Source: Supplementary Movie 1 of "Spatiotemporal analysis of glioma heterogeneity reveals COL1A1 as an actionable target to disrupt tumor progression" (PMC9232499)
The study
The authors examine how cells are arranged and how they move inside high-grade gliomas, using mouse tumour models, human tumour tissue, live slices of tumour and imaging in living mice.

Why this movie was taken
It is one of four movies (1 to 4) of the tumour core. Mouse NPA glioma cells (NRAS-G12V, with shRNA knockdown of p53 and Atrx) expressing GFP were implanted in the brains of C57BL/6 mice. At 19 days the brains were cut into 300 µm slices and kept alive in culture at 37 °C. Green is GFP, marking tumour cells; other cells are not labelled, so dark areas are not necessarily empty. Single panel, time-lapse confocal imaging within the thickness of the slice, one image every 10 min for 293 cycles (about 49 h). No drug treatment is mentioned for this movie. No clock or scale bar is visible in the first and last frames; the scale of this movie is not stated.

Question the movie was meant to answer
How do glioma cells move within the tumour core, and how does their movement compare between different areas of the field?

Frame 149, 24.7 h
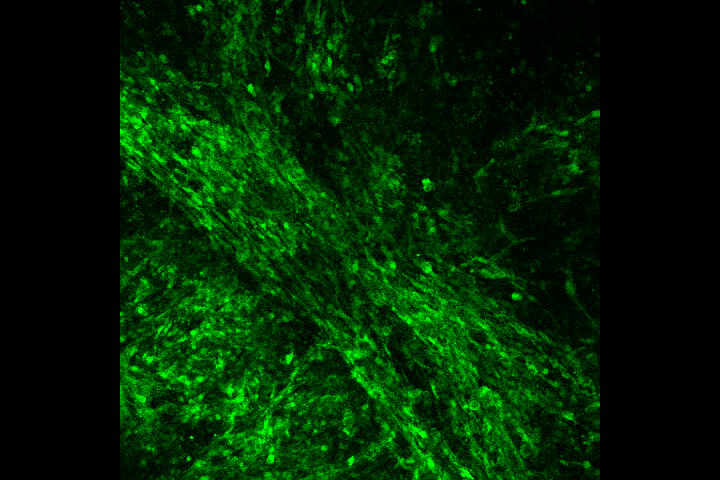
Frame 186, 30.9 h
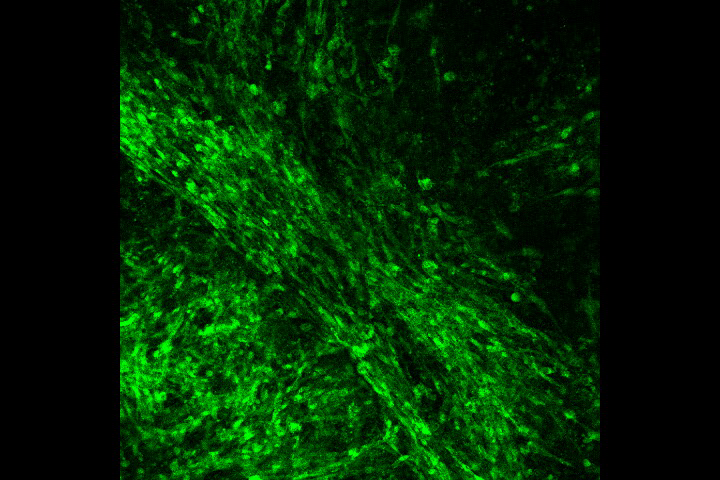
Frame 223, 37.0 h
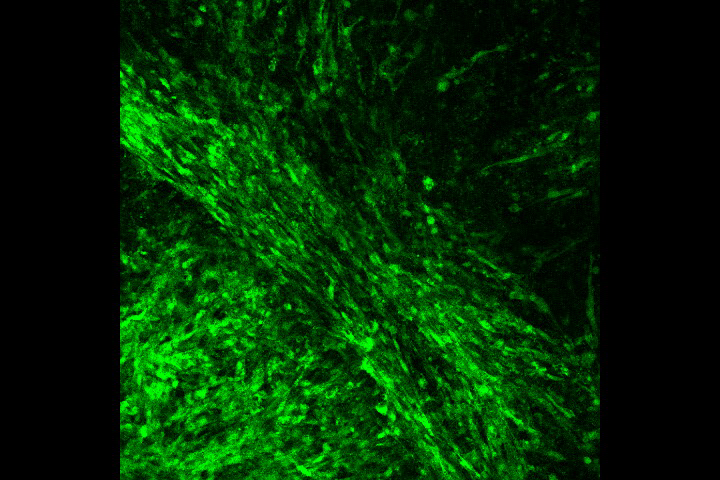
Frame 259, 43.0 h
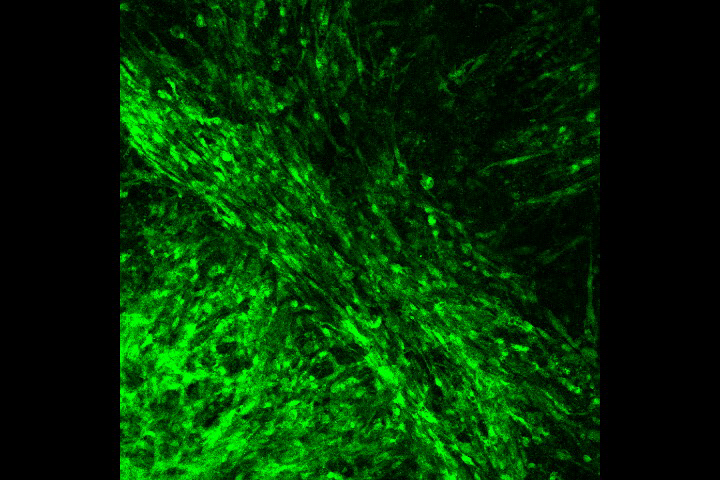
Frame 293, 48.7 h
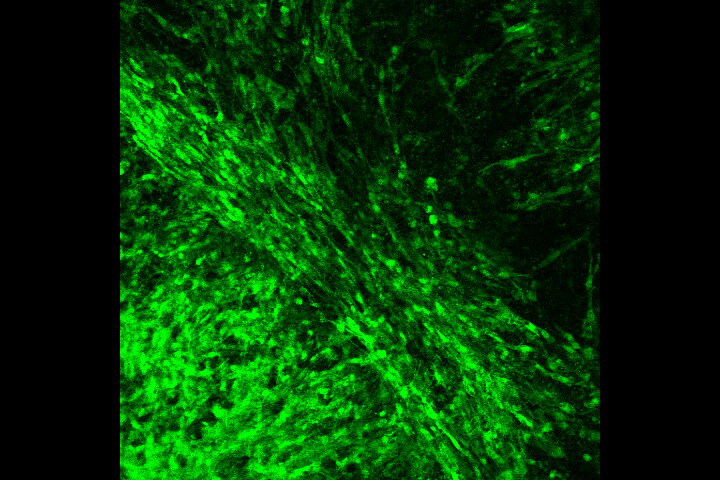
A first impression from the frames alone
A rounded tumour cell persists for about a day and drifts with the tissue, acting as a natural passive tracer. In the close-up panels a small, bright, round GFP cell sits in the pocket in every sampled frame from about 37 h to 48.7 h. A similar round cell can be followed back, less surely, to about 25 h. It shows no visible process and stays round, but its place shifts smoothly and slightly toward the main band, the same direction in which the crowd and strand move. A cell without a leading process is unlikely to be crawling, so its drift suggests that at least part of the advance is carriage of the tissue rather than individual migration. That bears on the question the notes leave open: crawling, or being pushed or settling. The rounded state also lasts much longer than a normal mitosis, so the cell may be arrested, dying, weakly adherent, or an engulfed GFP body. Its identity between sampled frames is inferred.

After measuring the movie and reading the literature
A round body drifts with its tumour region
One small round fluorescent body in a living tumour slice stays round for about 30 hours and moves at nearly the same speed and direction as the tissue texture around it, so the region carries it along, although the film cannot show whether the region is deforming passively or crawling together.

What cannot be tested comes first. This film has no label on host tissue, no beads, no depth series and no death marker. It can show that a round body is carried, but not what carries it.

The body is real. One round GFP body was followed frame by frame, with no step above 1.2 px in 10 min. Its identity is secure for about 30 h, from frame 110 on. A dim spot continues the same path back almost to the start, but there its shape is poorly defined. It is about 9 um across if the field is 850 um, and has no visible process.

It moves with its surroundings. With the body blanked out, local texture flow agreed with its velocity within 0.3 px/h in 7 of 7 epochs and within 0.15 in 5 of 7. The two earliest epochs are weaker evidence because the tracker may have followed texture. In two middle epochs the body was first slower, then faster, than the flow. Both sped up about threefold and then slowed. The opposite corner hardly moved, which excludes stage drift. Other long-lived round bodies follow the flow here (82-105 per epoch) and in 3 of 3 other core movies (8, 44 and 6 bodies), though those maps were not masked. In two border movies host and tumour textures moved together, less clearly in the second half of movie 6.

How much does carriage explain? In tracks of 3 h or more in the lower-left crowd it makes up 61% of mean squared velocity. Over 30 min, cells there move at 6.5 um/h against a common drift of 2.3 um/h, so most short-term movement is individual wandering. Along the main band a weak axial motion remains after local flow is removed, which supports real crawling there.

The cause is open. Slice deformation and a cohesive crawling mass would carry a passive body alike. The first reader's inference is therefore only partly supported: carriage yes, "not migration" no.

The same corner is Zone C of Fig. 7, classed as a flock from raw velocity angles. Fig. S17F shows positive correlation throughout that zone, as common translation would. S16 and S18-S20 were read only as captions.

Passive advection in tumour tissue is known from microbeads in spheroids. What remains new is small: a natural tracer in a glioma slice, and a caution. A host-tissue label, z-stacks and a death reporter would decide.

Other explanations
1. Dragged by true collective migration. For: a passive body in a flock moves the same way; the source reports elongated cells in the flock zone; in the main band, subtracting local mean flow leaves a weak axis of motion along the band (nematic order 0.16-0.20 at -43 to -51 degrees), so real crawling along fibres exists. Against: round and other blobs have the same mean drift; host tissue also moves in movies 5-6. About 40% as the cause; not excluded.
2. The body crawls at the same speed without a visible process. For: epochs 108-150 and 150-186 differ from the flow by 0.27-0.29 px/h, first slower and then faster. Against: smooth path and agreement elsewhere. About 10%.
3. Serial replacement by different bodies. Under 3% after frame 110; perhaps 20% before.
4. Stage or display drift. Against: opposite corner nearly still. Under 2%.
5. Ordinary mitosis. Against: about 30 h round with no division. Arrest, death, quiescence, engulfed debris, or an elongated cell seen end-on remain open.

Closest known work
Nearest opened: PMC7455028, which models Dorie et al.: inert microbeads and labelled cells carried into tumour spheroids by cellular flow. Same: inert objects report advection in tumour tissue. Differs: spheroids and added beads. PMC9232499 (opened, the source): same movie and direction, read as flock migration; no tracer. PMC11095212 (opened, passages): follow-up with the same tracking pipeline; passages returned mention no passive tracer or drift correction. PMC7244185, PMC6503361, PMC5789681: search openings only. Left as new: one endogenous round body in a glioma slice matched to local flow, and its caution for reading the flock label. Four searches are not proof of absence.

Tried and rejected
Tracking from the last frame and the first linker failed on the blank frame 294. The test for faster elongated cells failed for lack of numbers (n = 0-6 strongly elongated tracks). Those few do not settle it: means such as 1.74,-0.32 px/h (n = 4, near the body) are higher than round blobs, which would fit extra crawling. Zone borders in a check are my approximate redrawing; my Zone B is more polar (0.39) than nematic (0.08) at 2 h, unlike the paper's stream, until local flow is removed (nematic 0.17). The linker gate favours slow movers. Leave-one-out subtraction was rejected as proof of passivity. Flow estimates vary with lag near the band.

